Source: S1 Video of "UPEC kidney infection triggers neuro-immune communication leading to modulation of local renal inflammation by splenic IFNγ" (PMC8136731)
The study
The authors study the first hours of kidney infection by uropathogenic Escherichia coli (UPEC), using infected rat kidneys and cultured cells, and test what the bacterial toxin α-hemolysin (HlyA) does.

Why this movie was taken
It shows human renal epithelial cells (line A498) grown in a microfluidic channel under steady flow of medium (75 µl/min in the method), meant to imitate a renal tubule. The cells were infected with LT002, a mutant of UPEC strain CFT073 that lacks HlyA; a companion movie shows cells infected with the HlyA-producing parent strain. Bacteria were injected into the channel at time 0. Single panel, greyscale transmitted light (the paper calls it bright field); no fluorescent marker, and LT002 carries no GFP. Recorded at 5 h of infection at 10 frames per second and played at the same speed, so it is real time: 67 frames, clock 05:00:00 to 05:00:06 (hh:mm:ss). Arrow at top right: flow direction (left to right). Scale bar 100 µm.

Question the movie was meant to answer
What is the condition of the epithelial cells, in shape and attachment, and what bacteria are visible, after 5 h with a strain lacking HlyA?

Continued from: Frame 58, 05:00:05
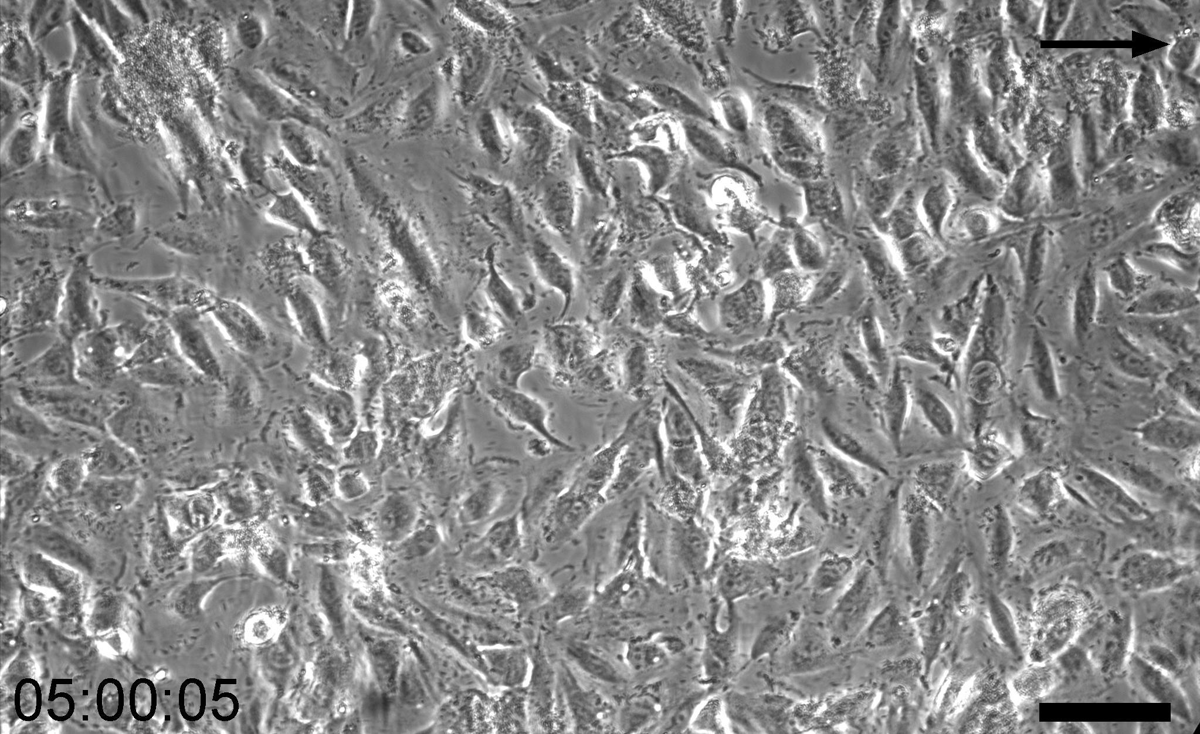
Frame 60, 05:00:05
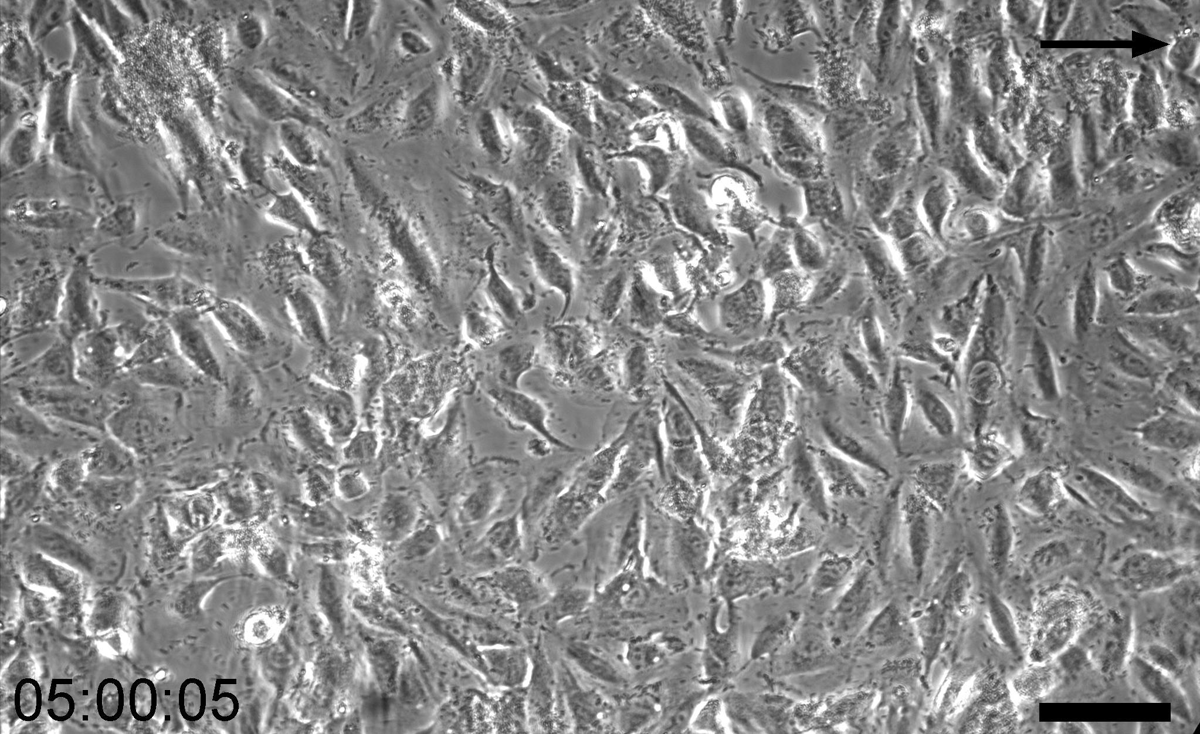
The epithelium shows no clear change over this 0.2 s. The bright heap, the granular patches and the fixed tips of the spindle-shaped cells beside it all keep their places while loose bacteria are deflected past them.

The granular cells here may not all be in the same state. Just above the heap, a tapered cell keeps a textured body and clear edges at one end, while coarse grains about the width of a bacterium cover the other end, spill past its outline and run toward the heap. That spread beyond one cell favours LT002 clustered on the surface, perhaps mixed with debris, and the grains stay while single bacteria move on, so they are bound to something. Close by, a rounded cell holds finer grains within a smooth border, which fits vesicles or granular cytoplasm in a stressed cell at least as well, though internal bacteria remain possible. Granular texture alone is therefore a poor measure of bacterial load; grains that cross cell borders are the stronger evidence for colonisation.

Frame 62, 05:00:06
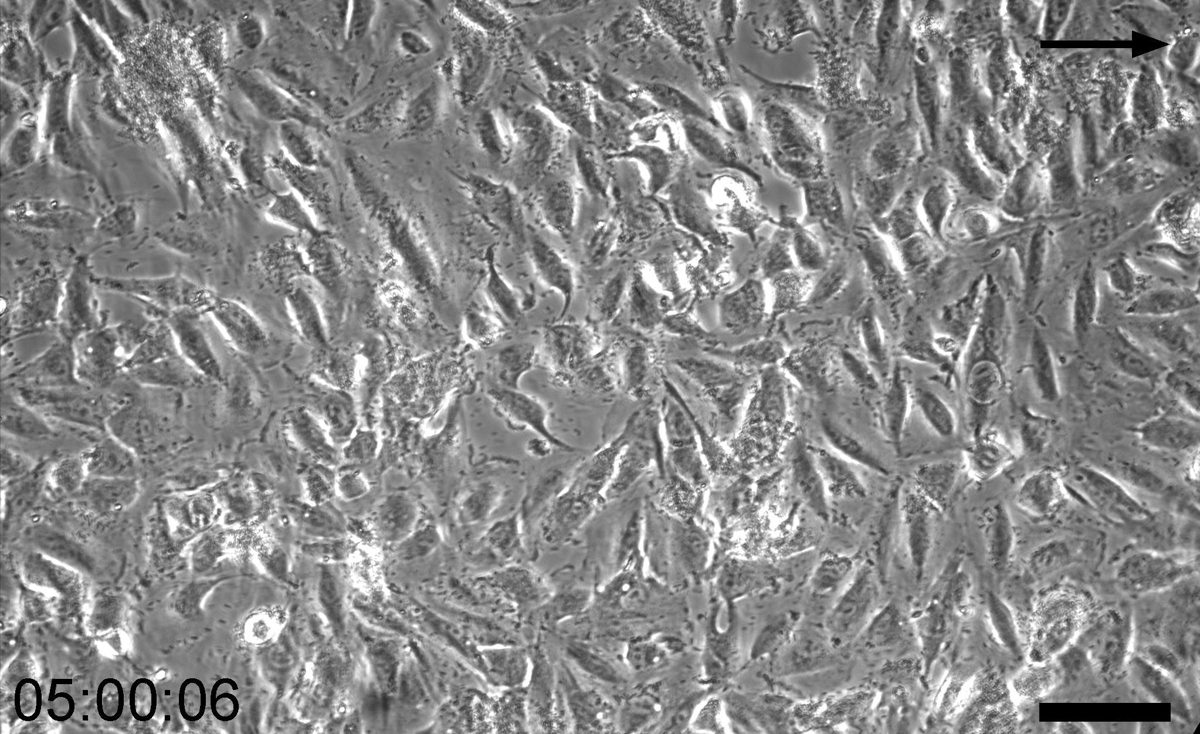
The epithelium shows no clear change over this 0.2 s. On the downstream side, the large round body and the angular cell below it keep their places, while loose rods pass quickly between them.

The angular cell may still be linked to a neighbour. A thin, nearly straight line about 45 µm long runs from it to the lower tip of a spindle-shaped cell upstream, and stays in place. If the angular cell has pulled in, this could be a retraction fibre, a strand of membrane and actin left between old adhesions, which would help explain how a contracted cell resists being swept away. It could equally be the edge of a flat cell or a small gap.

Farther up, two or three rods meet at an angle between the tips of two spindle-shaped cells and hold that arrangement while others go by. They are probably LT002 siblings that stayed attached after division, though I see no division happening.

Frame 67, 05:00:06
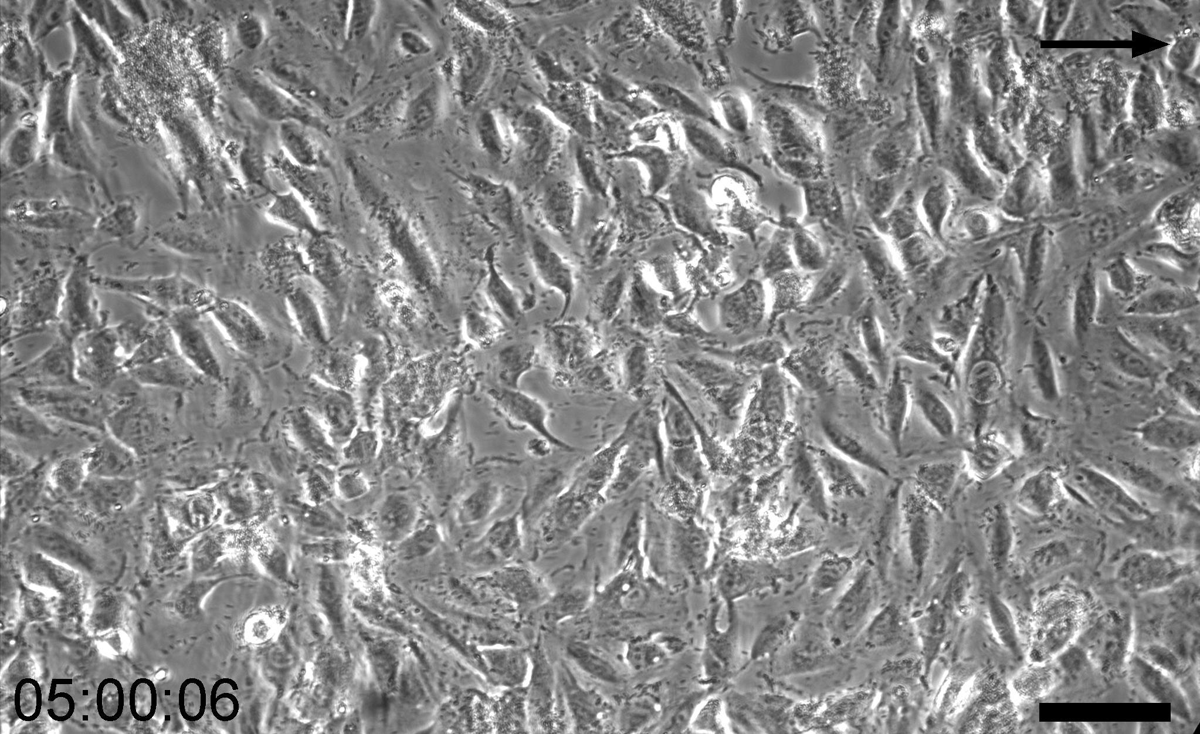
The epithelium shows no clear change over this last half second. On the downstream side, the large round body, the angular cell below it, the angled pair of rods and the heavily coated cell all keep their places. The coated cell's grains spread past its border in a broad fringe, which favours surface LT002, perhaps with debris. An oval outline shows through, so the cell has not been wholly lost, though its membrane state remains unknown.

Loose bacteria are still streaming by, and faster than at the start: their mean speed has risen over the six seconds from just under 40 to nearly 60 µm/s, while about a third fewer are visible at once. The flow near the surface has probably quickened, perhaps through pump pulsation, and cells and attached rods have held on through it.

Most A498 cells thus stay attached and spread or elongated after five hours with abundant bacteria, while rounding, retraction and heaps are scattered. Adhesion and probable multiplication do not require HlyA. In the companion movie the HlyA-producing parent makes many cells bleb, round up and pull apart between 4 and 5 h, so the contrast fits a role for HlyA, although the focal damage here still needs an uninfected channel.

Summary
A498 renal epithelial cells resist flow through adhesions anchored to their actin cytoskeleton, while UPEC stay in the channel only if they grip cells or floor, generally through fimbriae, or linger in slow fluid. HlyA, known from other work to form membrane pores, is absent from LT002. From clock 05:00:00 to 05:00:06 the epithelium is almost stationary but the bacteria are not. Most cells stay attached and spread or spindle-shaped, many with tapered ends fixed across the flow. Scattered rounded, angular or heaped cells are probably retracting or dying, yet remain tethered. LT002 forms two populations. Some rods, rows, threads and dense granular patches hold their places, mostly on or against cells. About a thousand others at a time are carried downstream close to the surface, mostly at 20 to 80 µm/s, bending around raised cells and the heap; hardly any goes upstream, so flow rather than swimming dominates. Their mean speed rises from just under 40 to nearly 60 µm/s while fewer are seen at once. I see no cell detach, bleb or lyse, and no division. Six seconds is too short for spreading, death or bacterial growth to show, so for the epithelium the movie records the state reached after five hours, not how it arose.

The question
After 5 h with LT002, most A498 cells are attached and spread or elongated, with gaps and scattered rounded, retracted or heaped cells. Bacteria are abundant, both attached (singly, in rows and probably in dense clusters) and drifting past. Every frame shows the cells; comparing frames separates held from carried bacteria, and shows that most rods over open gaps are in transit. The movie answers clearly for attachment and visible bacteria, but only partly for cell condition: without a viability dye, spread cells could still be injured, and granular texture cannot separate bacteria from debris or vesicles. In the companion movie of the HlyA-producing parent, many cells bleb, round up and pull apart between 4 and 5 h. The contrast fits a role for HlyA, but the focal damage here needs an uninfected channel and the starting layer.

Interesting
1. A stream of LT002 slides along the epithelium five hours after injection. The rods probably include daughters shed by attached bacteria, as shown for the parent strain in the same kind of channel (PMC10117878), and at least one clump about 10 µm across passes too. I am sure of the stream, less sure of its source. The speed-up over six seconds probably comes from the pump. Test: record flow and bacteria together for minutes, and count bacteria entering and leaving the field.

2. Attached load is patchy: densely coated cells sit within tens of micrometres of cells with few rods. Founders may have multiplied in place, or bacteria may have gathered on damaged cells. I am fairly sure of the patchiness, unsure of the cause. Test: time-lapse from injection with a viability dye and two differently labelled LT002 populations; single-label patches would favour local growth.

3. Some attached bacteria form curved threads of about 15–40 µm, at least one apparently segmented. They could be chains of daughters or filaments that stopped dividing. Confidence is moderate, because cell edges can mimic them. Test: membrane and DNA stains at high resolution, with static culture for comparison.

4. Some cells contain round bodies or curved internal bars, including one body about 25 µm across. Drifting bacteria cross that one almost straight, so it is probably low, but it could be a vacuole, a swollen nuclear region, folds or internalised bacteria. Confidence in any one is low. Test: confocal imaging of labelled LT002 with outside-only antibody staining, plus uninfected controls.

